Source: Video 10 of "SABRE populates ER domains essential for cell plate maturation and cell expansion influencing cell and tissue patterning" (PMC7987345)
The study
The authors delete SABRE, a gene found throughout eukaryotes and first identified in plants, in the moss Physcomitrium patens, and use live imaging to ask where the protein acts and what it does in cell growth and division.

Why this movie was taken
It follows the endoplasmic reticulum (ER) through division of the apical cell of protonemal filaments (single-file, tip-growing juvenile tissue) and for hours afterwards. Three panels, left to right: control, sabre null 1 and sabre null 2 (two example cells of the deletion mutant). The signal, in greyscale, is an ER marker; the caption does not name it, but the text indicates SP-GFP-KDEL, a GFP in the ER lumen. The paper says the ER signal also outlines the nuclear envelope once it re-forms after mitosis, and that ER is present at the developing cell plate, the new partition between daughter cells. Single confocal images every 10 min, printed clock 0 to 530 min. The panels need not start at the same division stage. Scale bar 5 µm.

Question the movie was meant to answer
How do the ER at the cell plate and the position of the apical nucleus change during and after division, with and without SABRE?

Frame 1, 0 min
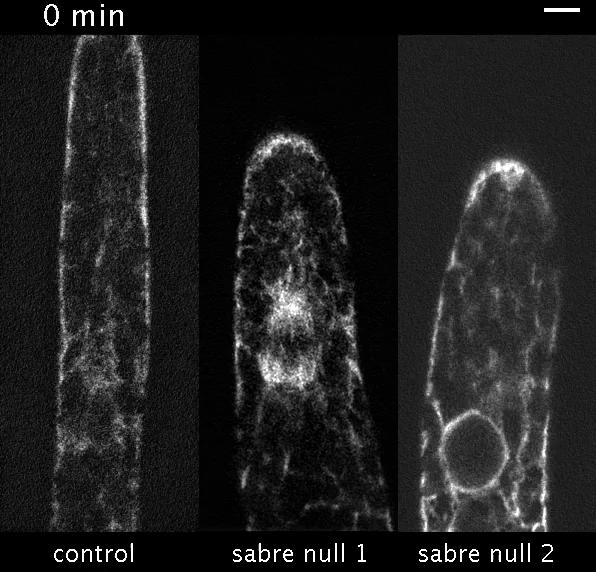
The apical cell of a moss protonema grows at its tip and divides repeatedly, leaving a subapical daughter behind at each division. Its ER is a continuous network lying under the plasma membrane, running through the cytoplasm and joined to the nuclear envelope, so the lumenal GFP marker can report both ER organisation and nuclear position. In plant cells generally, the envelope breaks down at mitosis and ER gathers around the spindle; a phragmoplast, a microtubule and actin array, then guides vesicles to build the cell plate outward to the side walls, with ER threading through it. The apical nucleus normally then moves forward to keep pace with the tip. The comparison asks whether these steps need SABRE.

The three cells are at different stages. In null 1, no envelope ring is visible and ER is massed on either side of a darker gap, as expected if it caps a mitotic spindle or the separating chromosomes. The control also lacks a ring and has two weaker ER accumulations around a gap, so it is probably in mitosis too. Null 2 has an intact envelope around a nucleus roughly 9 µm across; one frame cannot say whether it is before or after division. ER is enriched beneath both mutant tips, but the control tip lies outside the field, so that cannot be compared.

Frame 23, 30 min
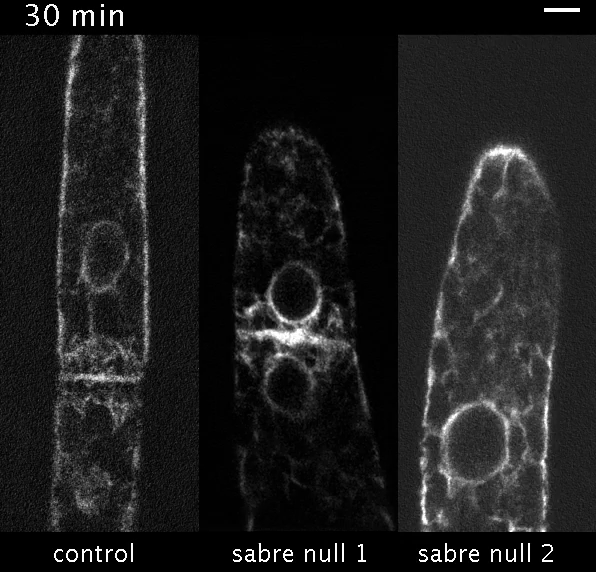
The control and null 1 complete mitosis and build a new partition, confirming that both were dividing at 0 min. In null 1, a band of ER appears within the former gap by 10 min, so that cell was probably already in anaphase or telophase. The control's band follows about 10 min later. By 30 min both bands span nearly the whole cell, as expected once a phragmoplast has guided the plate outward, and the envelopes of both apical nuclei have re-formed.

The outcomes already differ. The control's ER line is thin (about 0.8 µm) and straight, though an ER meshwork still flanks it on both sides, and its apical nucleus lies roughly 12 µm ahead. Null 1's line is thicker (about 1.5 µm) and uneven, densest between the two nuclei, and its apical nucleus sits only about 2 µm from it. Null 1 started ahead, so a simple delay does not explain this; SABRE may help limit ER at the plate or free the nucleus to move.

Null 2 remains undivided, its envelope intact, while its tip advances about 2 µm.

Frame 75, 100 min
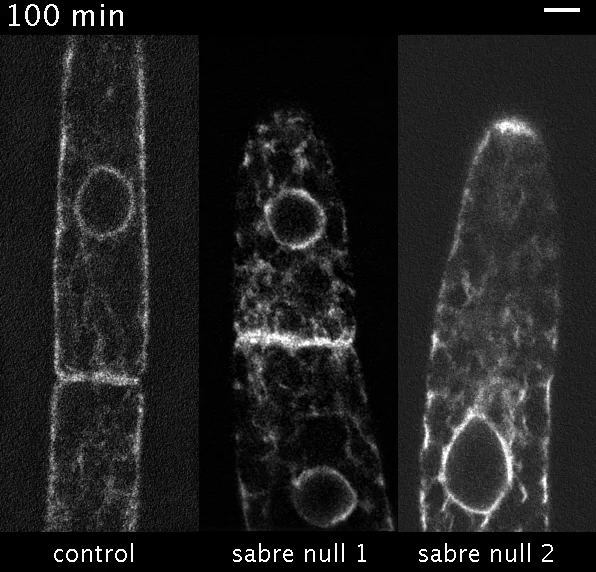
The null 1 apical nucleus now moves away from the plate, so losing SABRE delays this step in this cell without blocking it, weakening my earlier idea of a trapped nucleus. It stays put until 40 min, then advances until about 80 min and levels off roughly 12 µm ahead of the plate. Its sister nucleus is already retreating by 40 min, so transport isn't generally disabled. The control nucleus runs to about 22 µm from its plate by 50 min, slips back 5–6 µm by 90 min, then regains about 20 µm. A sizeable backward slip therefore also occurs with SABRE.

The plates differ most early. At 60 min the control has lost most nearby ER and keeps a thin line, while null 1's band, distorted at 40 min and then straight, is nearly twice as thick. By 90–100 min the gap narrows, because ER gathers again above the control's plate; null 1 still has more ER on the basal face.

Null 2 is still undivided as its tip grows about 4 µm. Its intact nucleus lengthens from roughly 11 to 13–14 µm because its rear moves about 4 µm basally while its pointed front, facing gathered ER, shifts little. That suggests opposing cytoskeletal pulls or a held front; whether this precedes mitosis is unclear.

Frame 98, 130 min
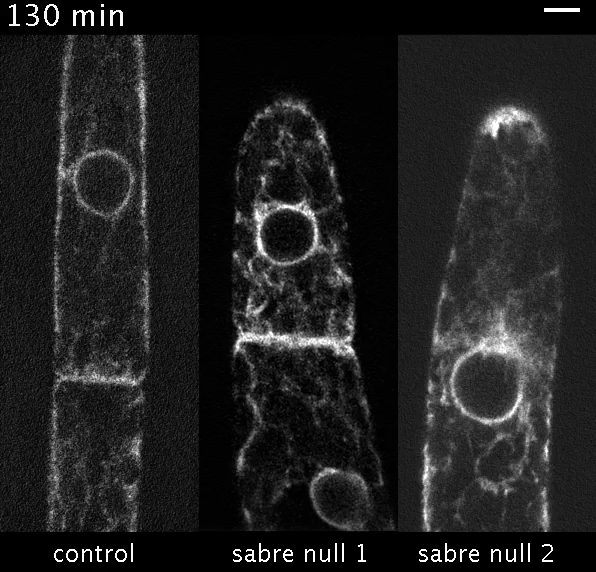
The undivided null 2 cell moves its nucleus forward far faster than its tip grows: the nucleus advances about 11 µm, fastest between 110 and 120 min, while the tip gains about 2 µm. As it travels, its drawn-out shape relaxes and it rounds up to roughly 10 µm across, and ER becomes concentrated on its leading side. Stretching first, then moving, then rounding fits a cytoskeletal pull that overcomes a rearward restraint, so long-range nuclear transport can work without SABRE. A control cell in another movie of the study also gathers ER on the tipward side of its nucleus just before mitosis, so this is probably normal preparation. The envelope stays intact and mitotic entry is not yet visible.

In null 1, the apical nucleus holds position until about 120 min, then slips back roughly 3 µm, although the tip has edged forward. The control nucleus instead gains about 3 µm. A slip this size could be ordinary fluctuation, since the control slipped further after its first run.

Null 1's plate still looks ER-rich 100 min after it spanned the cell, but its band, about 1.5 µm wide, is now only slightly thicker than the control's. The clearest remaining difference is ER on its basal face, so persistent ER retention at the plate is not established.

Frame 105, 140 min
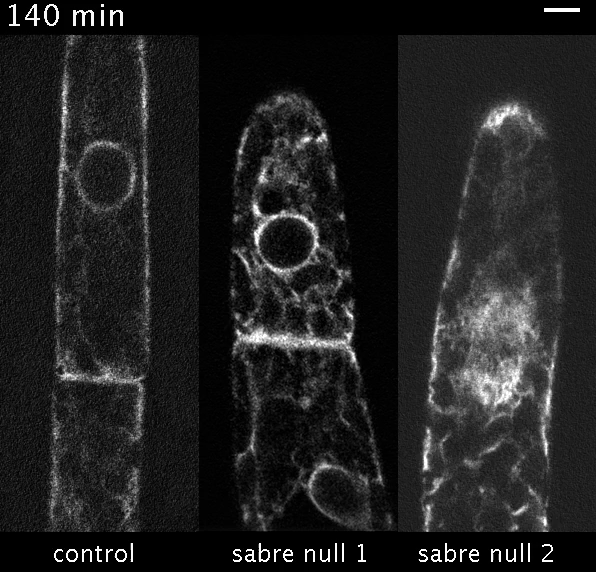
The null 2 cell now enters mitosis, within 10 min of its nucleus finishing its forward run. The intact nuclear envelope is gone, and fine, diffuse ER has gathered into two masses along the cell axis with a dimmer zone between them, roughly as null 1 looked at 0 min. In other plant cells, ER reorganises toward the spindle poles once the envelope breaks down (PMC10360171), so the dimmer zone probably holds the spindle midzone or chromosomes, neither of which is labelled. A nucleus merely out of focus would not explain these paired masses. The preceding movement therefore looks like pre-mitotic positioning, and neither it nor envelope breakdown requires SABRE.

In null 1, the apical nucleus slips back another 1 µm or so while the tip edges forward, nearly 4 µm in all since 120 min. That is still less than the control's earlier slip, so it may be ordinary fluctuation. Vacuole-like gaps now break up the ER between nucleus and plate, and ER remains on both faces of the plate. The control nucleus moves about 1 µm forward.

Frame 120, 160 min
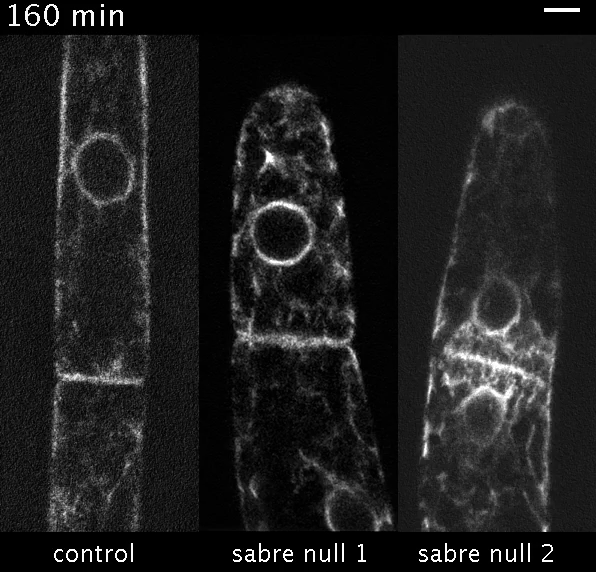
The null 2 cell completes mitosis and builds its partition quickly, so neither chromosome separation nor outward plate growth visibly requires SABRE. By 150 min a thin, slightly oblique line of ER already spans almost the whole cell, with ER strands running perpendicular to it. Those strands are probably aligned along phragmoplast microtubules, which are unlabelled. By 160 min the line is brighter but still only about 1 µm thick, with dense ER on both sides, so ER accumulates around the plate after it has spread. The apical envelope, a small ring about 5 µm across at 150 min, expands to roughly 7 µm, while the basal envelope is strongest facing the plate. Both nuclei remain within about 4 µm of it, but it is too early to call this a delay.

In null 1, the apical nucleus advances about 2 µm, then slips back nearly 1 µm, and ER stays on both faces of its plate. The control nucleus advances about 1 µm.

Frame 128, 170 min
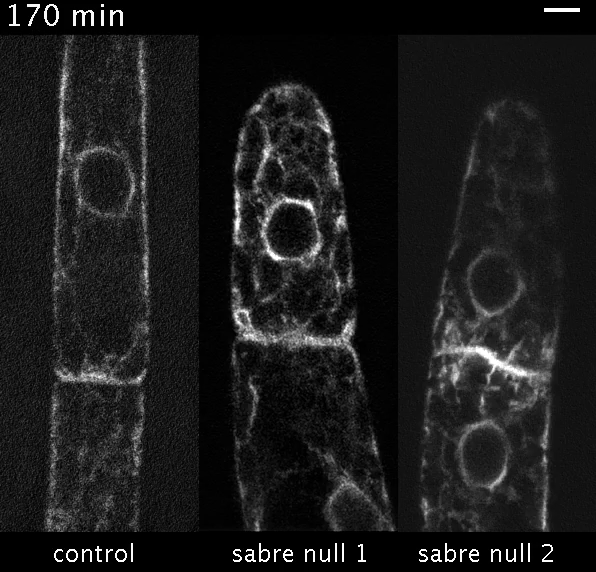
The null 2 daughter cells now separate their nuclei, but the partition between them buckles. The nearly straight oblique ER line has become a brighter S-shaped band that reaches both side walls, while the phragmoplast-like meshwork beside it breaks into patches and strands. Bending as this scaffold disperses suggests a young plate still too soft to resist uneven forces, perhaps from faulty wall deposition; neither wall nor cytoskeleton is labelled. Null 1's plate also distorted soon after spanning the cell, whereas the control's stayed straight, and another sabre null cell in the study buckles at a similar stage, so this looks like a shared mutant weakness.

The basal nucleus retreats about 5–6 µm and the apical one advances 3–4 µm, both still enlarging. The apical nucleus is now 6–7 µm from the plate, short of the control's 12 µm soon after its plate formed, but not held as null 1's was. Null 2's tip, which gained about 8 µm before mitosis, has stopped advancing since 140 min, and the dense ER beneath it has dispersed, so polar growth pauses as the cell divides.

Null 1's nucleus barely moves, with ER gathered at its plate's corners. The control nucleus slips back about 2 µm.

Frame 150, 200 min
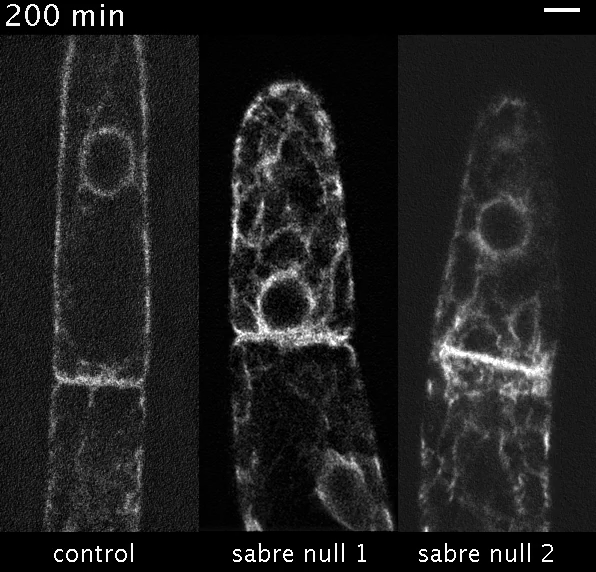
The null 1 cell now fails to hold its apical nucleus forward. After retreating about 2 µm by 180 min, the nucleus travels back another 6 µm by 190 min and by 200 min lies almost against the plate, about 10 µm back in all. Its envelope stays intact, so division does not explain this. The tip, which gained about 4.5 µm between 80 and 160 min, now barely moves: growth slows as the nucleus retreats, though which drives which is not shown. In moss, KCH-family kinesins help position nuclei (PMC8298521); loss of forward pull or anchorage, or a stronger backward pull, could cause the reversal. The control's largest slip was 5–6 µm and stopped far from its plate, whereas this one ends at the plate. Beneath the arriving nucleus, the ER at the plate thickens from about 1.6 to 2.2 µm, perhaps partly perinuclear ER carried in with it.

Null 2's apical nucleus advances about 8 µm instead, so retreat is not an immediate consequence of losing SABRE. Its buckled plate straightens by 190 min, showing that the distortion was reversible, perhaps as the partition stiffens. Dense ER persists on both sides, and the tip is still paused.

The control nucleus gains about 3 µm, and its plate remains a thin ER line with a few strands nearby.

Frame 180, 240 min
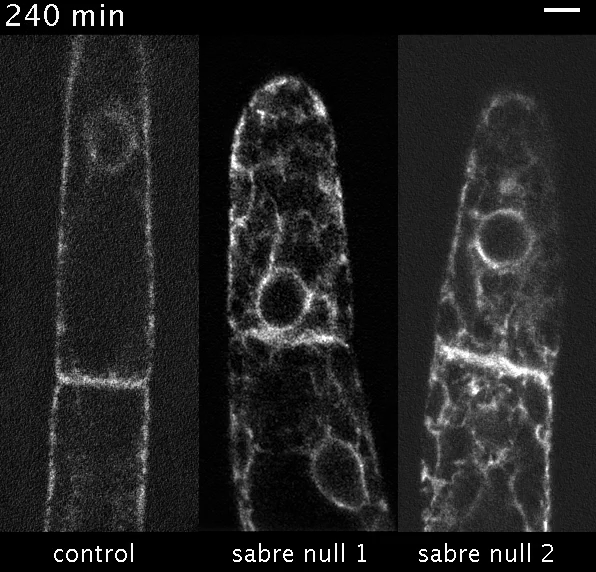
The null 1 cell keeps its apical nucleus parked against the ER-rich plate for the whole 40 min, so the earlier retreat has become a stable mislocalisation rather than a brief excursion. An ER strand reaching tipward from the envelope at 240 min suggests the nucleus is still linked to forward cytoplasm, but without enough net pull to move it. The subapical sister nucleus drifts about 2 µm toward the plate, while the tip gains less than 1 µm.

Null 2's apical nucleus stalls until about 230 min, then slips back 1–2 µm while the tip remains almost still. That is still within the control's fluctuations, so it isn't yet a null 1-type failure. Its straightened plate doesn't buckle again, but its ER band widens from about 1.1 to 1.6 µm and dense ER persists on both faces about 90 min after the plate spanned the cell, so ER is accumulating rather than failing to leave. The ER beside it keeps rearranging into strands and rounded loops, perhaps around vacuoles. A compact ER focus ahead of the nucleus at 210 min, with another at 240 min, may be one of the ER aggregates seen in other sabre null cells.

The control nucleus advances about 3 µm more; its dimmer envelope probably reflects focus. Its plate stays thin and straight.

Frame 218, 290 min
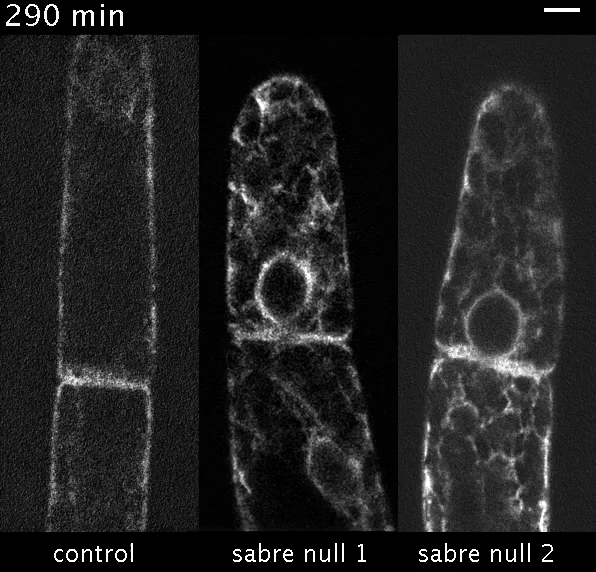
The null 2 cell now loses its forward nuclear position, as null 1 did. Its apical nucleus first gains 1–2 µm, then from 250 min travels back about 14 µm, fastest between 260 and 270 min, and rests against the ER-rich plate by 280–290 min. The tip still edges forward and the envelope stays intact. During the retreat the nucleus lengthens, with ER strands ahead and behind, and its front becomes pointed, as if pulled rearward against a remaining forward link. Both mutants first move the nucleus forward and reverse it well over an hour after plate formation. Backward movement alone is not a mutant trait: in another movie of the study a control nucleus slips back nearly 10 µm within about 100 min of division, yet stays some 17 µm from its plate. What is unusual here is that the nucleus does not stop, so SABRE probably supports sustained positioning, perhaps through cytoskeletal anchorage.

Null 1's nucleus creeps 1–2 µm off its plate but makes no real recovery, while the control's advances about 8 µm. Null 1's ER band thins from about 2 to 1.6 µm, whereas null 2's reaches nearly 1.9 µm as its nucleus arrives. ER thickened at null 1's plate too when its nucleus arrived, so nuclear return may add to it.

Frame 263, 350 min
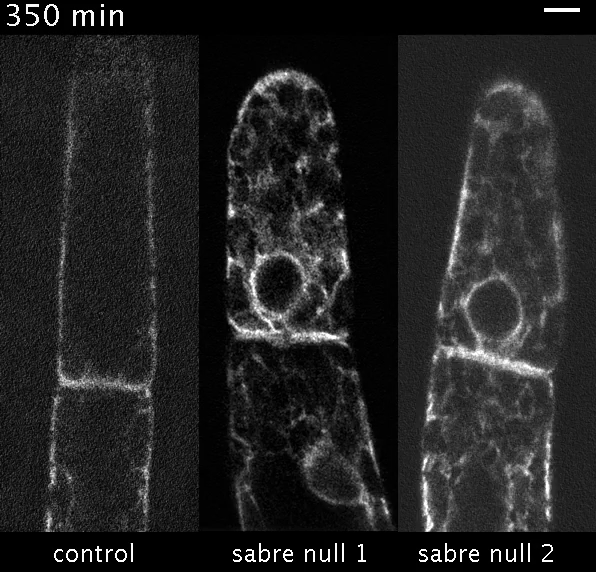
Both mutant cells keep their apical nuclei close to the plate for the full hour, so the retreats have become lasting mislocalisation. Null 1's nucleus settles slightly until about 310 min, then creeps forward 1–2 µm. Null 2's lifts about 2 µm, with no forward run like those before. ER strands join each envelope to the plate by 350 min; they could be tethers, or simply ER drawn out as the nucleus lifts. Both tips gain less than 1 µm, so the nuclei remain stranded in nearly stalled cells.

The control's ER-rich apical cytoplasm moves forward another 6–7 µm and almost leaves the field, though its nucleus can no longer be tracked. Behind it lies an ER-poor interior, probably a large vacuole, although the control's whole ER signal is also weakening. ER still threads through both mutant apical cells.

Null 2's ER band evens out after about 310 min but stays roughly 1.6 µm wide, against about 1.2 µm in the control. Null 1's fluctuates between about 1.5 and 2.5 µm. In both mutants most of the surrounding ER is on the apical face, where the nucleus sits, so the excess partly reflects ER drawn in around the stranded nucleus.

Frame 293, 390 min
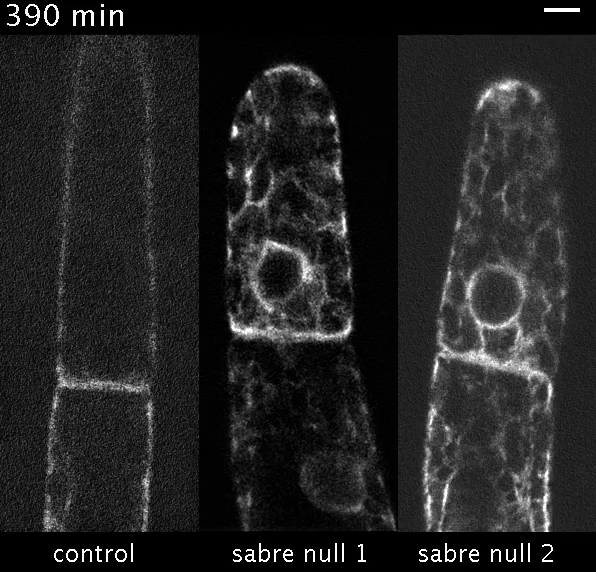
Both mutant cells still fail to restore a forward nuclear position, although each nucleus keeps a slight tipward drift. Null 2's rises about 2 µm, mostly after 360 min, and rounds up as two ER strands lengthen between its envelope and the plate. Because the strands extend without visibly stretching the nucleus, I now favour ER drawn out behind it over stiff tethers. Null 1's nucleus gains 1–2 µm, but by 390 min its envelope has an angular, tipward corner, probably from local cytoskeletal pull that produces little net transport.

Around these stranded nuclei, the ER stays mobile, rearranging into strands and loops, probably around vacuoles, so general cytoplasmic arrest is unlikely. Both tips advance less than 1 µm.

The two mutant plates now differ. Null 1's ER band has narrowed to about 1.3–1.5 µm, approaching the control's 1.2 µm, while null 2's is even but still about 1.7 µm. Excess ER at the plate is therefore reversible in null 1 and not yet reversed in null 2. The control's plate and ER-poor interior barely change; its nucleus remains out of view.

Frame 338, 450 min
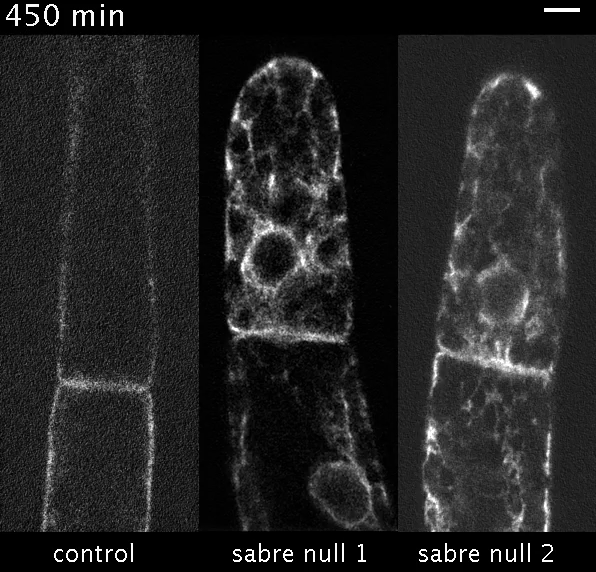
The null 1 cell now begins a slow recovery of nuclear position. Its apical nucleus barely moves until 410 min, then advances about 2–3 µm by 450 min, opening a gap of roughly 6 µm from the plate as the tip grows only about 1 µm. ER strands repeatedly link the envelope to side-wall and tipward cytoplasm, then rearrange. Net forward transport is therefore possible without SABRE, but it is weak compared with the fast early runs.

Null 2's nucleus stays about 5 µm above its plate. Its envelope turns angular by 440 min, suggesting local pulls that largely cancel; its later fading is probably focus. The ER strands beneath it break up and re-form while the nucleus holds station, so they do not look like fixed tethers.

Null 1's plate band stays fairly narrow, about 1.4 µm, apart from a brief ER flare at 440 min, and loses ER at its corners as the nucleus draws away. Null 2's band eases to about 1.5 µm. The control's plate stays thin and straight; its nucleus remains out of view.

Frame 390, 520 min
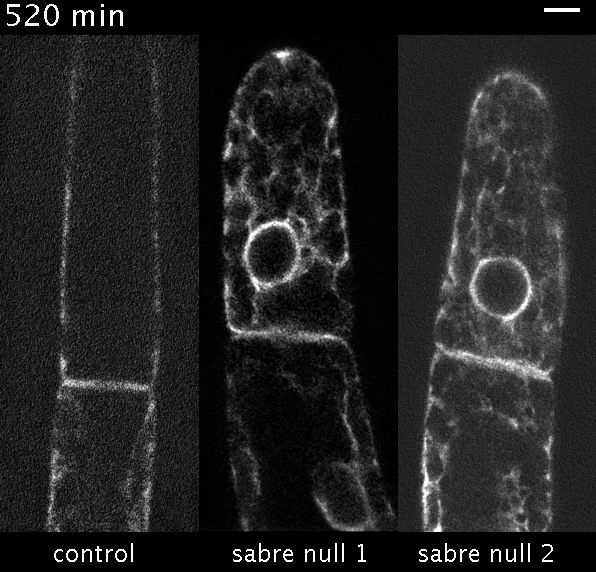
The null 1 cell stalls its recovery: its apical nucleus holds about 6 µm above the plate while the tip gains only about 1 µm, so the slow recovery I reported has not continued. The envelope becomes angular at its rear, with a thin ER strand running toward the plate, and by 520 min an ER-poor space, probably a vacuole, fills much of the gap behind it. Such a vacuole could help keep the nucleus off the plate without any active forward pull.

Null 2's nucleus dips nearly 2 µm by 470 min, angular and joined to the plate by short ER strands, then rises 2–3 µm and rounds up as those strands thin out. This timing weakens my view of the strands as merely passive, since they may follow cytoskeletal tracks that pull rearward, though only ER is labelled.

ER still flares briefly from both mutant plates, but by 520 min forms an even band, thin in null 1 and thicker in null 2. The control's plate stays thin.

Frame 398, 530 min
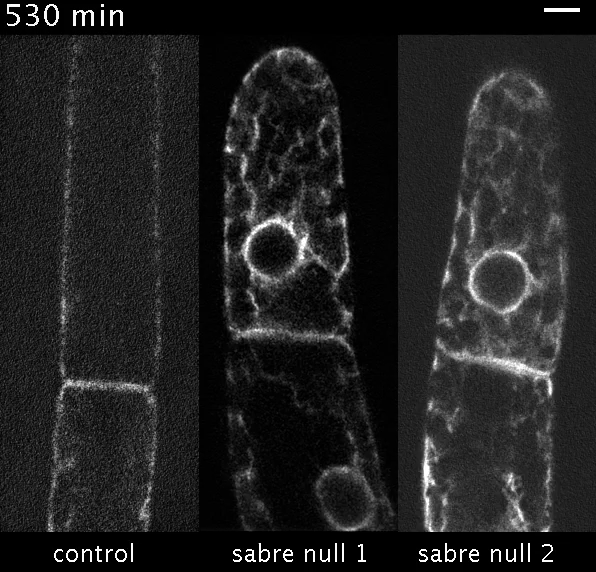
Both mutant cells end the movie with their apical nuclei still near the plate, and the last 10 min bring only small changes. Null 2's nucleus rises about 1 µm and stays round, extending its modest recovery to a gap of roughly 6–7 µm. Its rear ER strand has faded while another reaches sideways, so its links to the surrounding ER keep turning over. Null 1's nucleus holds station above the ER-poor, probably vacuolar, space and loses its angular rear, consistent with a relaxed local pull. The ER focus at null 1's apex disperses without measurable tip growth.

The control's partition and ER-poor interior are unchanged. Null 1's ER band is about 1.3 µm wide, null 2's about 1.4 µm and gently bowed, and the control's about 1 µm, so little of the earlier excess remains. Together, the cells suggest that SABRE limits ER build-up at the plate and supports sustained forward nuclear positioning, rather than mitosis or nuclear movement itself. Some of the build-up came as the nucleus returned, so the two defects may be linked. With two mutant cells and one control, and no cytoskeletal or wall marker, the mechanism remains open.

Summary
The moss apical cell divides, builds a partition and normally sends its apical nucleus forward as the tip grows. The control and null 1 are already dividing at 0 min and have partitions by 30 min. The undivided null 2 cell moves its nucleus forward at 100–130 min, has lost its envelope by 140 min and has a plate by 150 min; its tip then pauses for about 90 min. The control's plate stays straight and thin. Its nucleus runs to about 22 µm from the plate by 50 min, slips back 5–6 µm by 90 min, then advances with small reversals until it can no longer be tracked after about 290 min. Both mutant plates distort, then straighten, and carry excess ER at different times. Both mutant nuclei first advance, then retreat to the plate (null 1 at 170–200 min, about 10 µm; null 2 at 250–290 min, about 14 µm). By 530 min they have recovered only to about 6–7 µm from it, while the tips grow slowly.

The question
The movie answers this partly. With SABRE, ER at the plate forms a thin line (0.7–1 µm at 30–70 min, then mostly 1.1–1.4 µm) and the nucleus stays well ahead. Without it, null 1's band is nearly twice as thick early (1.5–1.9 µm at 30–60 min), close to the control's at 100–180 min, and about 2 µm thick when its nucleus returns. Null 2's band starts as thin as the control's, though flanked by dense ER, and widens to 1.5–1.9 µm from 230 min. Both are near 1.3–1.4 µm by 530 min, so ER builds up and subsides rather than clearing slowly. The nucleus separates from the plate but does not stay forward: null 1's lies against it at 200 min, null 2's by 290 min, and both remain near it at 390 and 530 min. Limits: two mutant cells, one control, the control nucleus leaving view, and in another movie of the study a control cell that keeps an ER meshwork by its plate for 90 min. The cause is not shown.

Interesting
1. The mutant nuclei advance before reversing, roughly 100–150 min after plate formation. Reversal alone is not abnormal: in another movie a control nucleus slips back nearly 10 µm but stays far from its plate. Two more sabre null nuclei in the study's nuclear-tracking movie also reverse after an early advance, and one later recovers while its tip keeps growing. SABRE may support the anchorage that stops a normal backward slip. The reversal is clear; the mechanism is a guess. Test: image microtubules, actin and nuclei together, depolymerise each filament type during retreat, and express SABRE again.

2. Young mutant plates buckle and then recover (null 2 at 170–190 min; null 1 milder, around 40 min), as does the null cell in another movie of the study. Wall deposition could be late, leaving the plate soft. I am confident of the bending in null 2, less of its cause. Test: time callose and cellulose staining with a membrane marker and a phragmoplast marker.

3. Growth slows around the nuclear failure. Null 1's tip grows about 3.4 µm per hour at 80–160 min but about 0.8 µm per hour after 170 min, when its nucleus retreats; null 2's tip gains about 8 µm before mitosis and about 4 µm in the next 390 min. The control's apical cell meanwhile develops an ER-poor interior, probably a vacuole, whereas ER still threads through both mutants. Poor vacuole expansion might limit growth or nuclear advance, or follow from slow growth. Confidence is low, because the control tip is out of view and its whole ER signal weakens. Test: use a tonoplast marker and measure growth in many cells.

